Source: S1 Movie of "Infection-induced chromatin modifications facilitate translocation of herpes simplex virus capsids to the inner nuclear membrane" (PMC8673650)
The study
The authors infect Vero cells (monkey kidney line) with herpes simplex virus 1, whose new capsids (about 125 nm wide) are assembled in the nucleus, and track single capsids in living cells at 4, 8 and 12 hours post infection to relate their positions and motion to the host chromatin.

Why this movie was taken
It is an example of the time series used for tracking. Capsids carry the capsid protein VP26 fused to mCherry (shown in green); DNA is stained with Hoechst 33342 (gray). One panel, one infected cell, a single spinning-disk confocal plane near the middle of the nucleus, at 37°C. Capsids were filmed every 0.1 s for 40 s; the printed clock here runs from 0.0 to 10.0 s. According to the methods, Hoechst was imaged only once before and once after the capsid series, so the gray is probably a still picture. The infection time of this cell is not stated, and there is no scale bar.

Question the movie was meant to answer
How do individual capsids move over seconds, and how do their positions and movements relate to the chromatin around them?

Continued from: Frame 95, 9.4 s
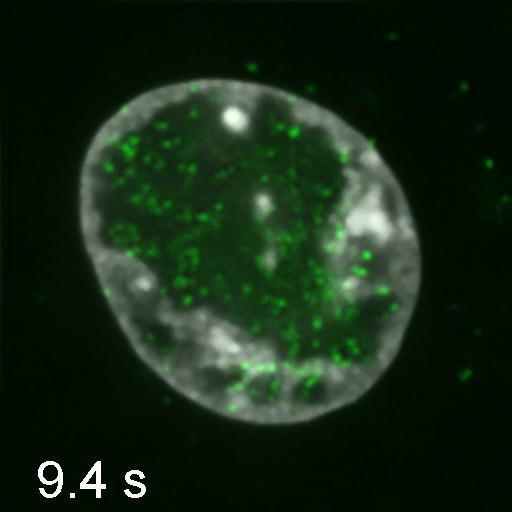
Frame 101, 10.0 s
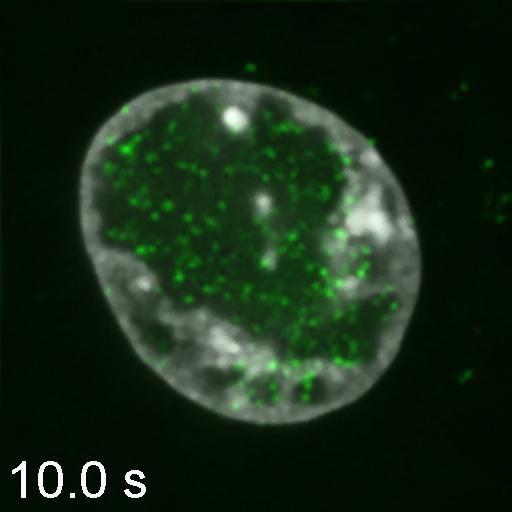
Individual capsids remain held at a few chromatin sites as the open compartment mixes again. The spot inside the lower left shell is still there at 10.0 s, 1.3 s after it appeared, dimmer and no nearer the envelope, and the one in the tip of the lower right lobe has kept its place since about 8.8 s. The lower-shell pocket stays occupied to 10.0 s, its row bright toward the compartment side at 9.7 s and then extended inward; capsids in the right-hand pocket rearrange into a curved group. Signal higher on the inner edge of the lower right mass also persists, though replacement is possible. The ring-like VP26 group left of the lower island breaks up after about 9.5 s, so chance arrangement explains it better than an unstained body.

Taken over the full 10 s, chromatin lowers how many capsids are present more clearly than it slows them. Puncta are a third to a half as dense over inner chromatin as in the compartment, and sparser still near the rim. Yet the VP26 pattern keeps a correlation of about 0.43 over half a second in the compartment and 0.40 among chromatin; only at the rim is it high, 0.80. Diffusion bounded by pocket walls, with occasional binding or trapping, fits this. I saw capsids reach the shell but none cross it, and ten seconds in one thin plane cannot exclude rare passage.

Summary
HSV-1 has reorganised this nucleus into a large, Hoechst-poor interior, probably the replication compartment, surrounded by a chromatin shell with pockets. Capsids are too wide for nuclear pores and must reach the inner nuclear membrane to leave, so this shell lies in their path.

From 0.0 to 10.0 s, VP26 puncta in the interior reshuffled within tenths of a second, without common drift, as diffusion predicts. Bright groups formed and dissolved there, for example left of the central chromatin islands at 1.6–1.9, 2.4–2.6 and 4.8–5.0 s. Capsids among the inner chromatin and in its pockets rearranged about as fast; only those on the nuclear rim were held as a group. Holds elsewhere were individual and often reversible: the compact lower right chromatin body kept signal over or beside it from about 5.2 s and lost most of it by 6.4 s. Late in the movie capsids appeared deeper in the periphery. A lower-shell pocket, almost empty until 8.0 s, filled from its compartment side by 8.5–8.7 s, and a spot in the lower left pocket split at 8.6–8.7 s, leaving one part inside the dense shell to 10.0 s. I saw no capsid cross the shell completely.

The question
The movie answers partly. Position depends clearly on chromatin: puncta are a third to a half as dense over inner chromatin as in the compartment, and sparser still near the rim. Short-term motion does not: over 0.5 s the VP26 pattern keeps a correlation of about 0.43 in the compartment and 0.40 among inner chromatin, against 0.80 at the rim. Chromatin therefore seems to act mainly by excluding capsids and bounding where they can go, as expected for diffusion in open spaces walled by chromatin. In other cells capsid tracks indicated such "corrals" [PMC10373338], and random-walk models had capsids reach the envelope through low-density channels [PMC5473834]. The best individual holds are the spot in the lower left shell from 8.7 s and one in the tip of the lower right lobe from 8.8 s. Density, focus loss and a probably still Hoechst image prevent reliable identities, so caging and binding remain unresolved, as does passage through gaps.

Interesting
A VP26 spot in the lower left pocket brightens to 8.4–8.5 s, stretches outward and splits by 8.7 s, with the outer spot about half as far from the nuclear edge and staying there to 10.0 s. A capsid may have entered a gap in the shell. Confidence is moderate for the outward step, since a second capsid may have come into focus, and low for the cause. Image chromatin with the capsids, fast and in three dimensions.

A VP26 punctum just outside the upper nuclear envelope advances along it from about 1.5 to 6.7 s, by a tenth of the nucleus's width and nearly always in the same direction, then slips slightly back by 10.0 s. Microtubule transport of a capsid is possible. Confidence is high for the movement, low for the cause. Image microtubules and add nocodazole.

Some puncta on the nuclear rim, notably at the upper left and upper right, keep nearly the same places throughout. They could be capsids docking or budding, or held on the cytoplasmic face. Confidence is high for persistence, low for the stage. Label the envelope and the nuclear egress complex (pUL31/pUL34), and compare egress-deficient virus.

In the compartment, a group just inside the upper left chromatin border stays bright for all 10 s, unlike other interior groups, while the area beneath the bright upper chromatin body holds only about 60% of the usual puncta. The first may be a cluster or an unstained anchor; the second could be a nucleolar remnant, since enlarged replication compartments exclude the nucleolus [PMC6832731]. Confidence is high for both patterns, low for the causes. Label ICP8 and nucleolar proteins.

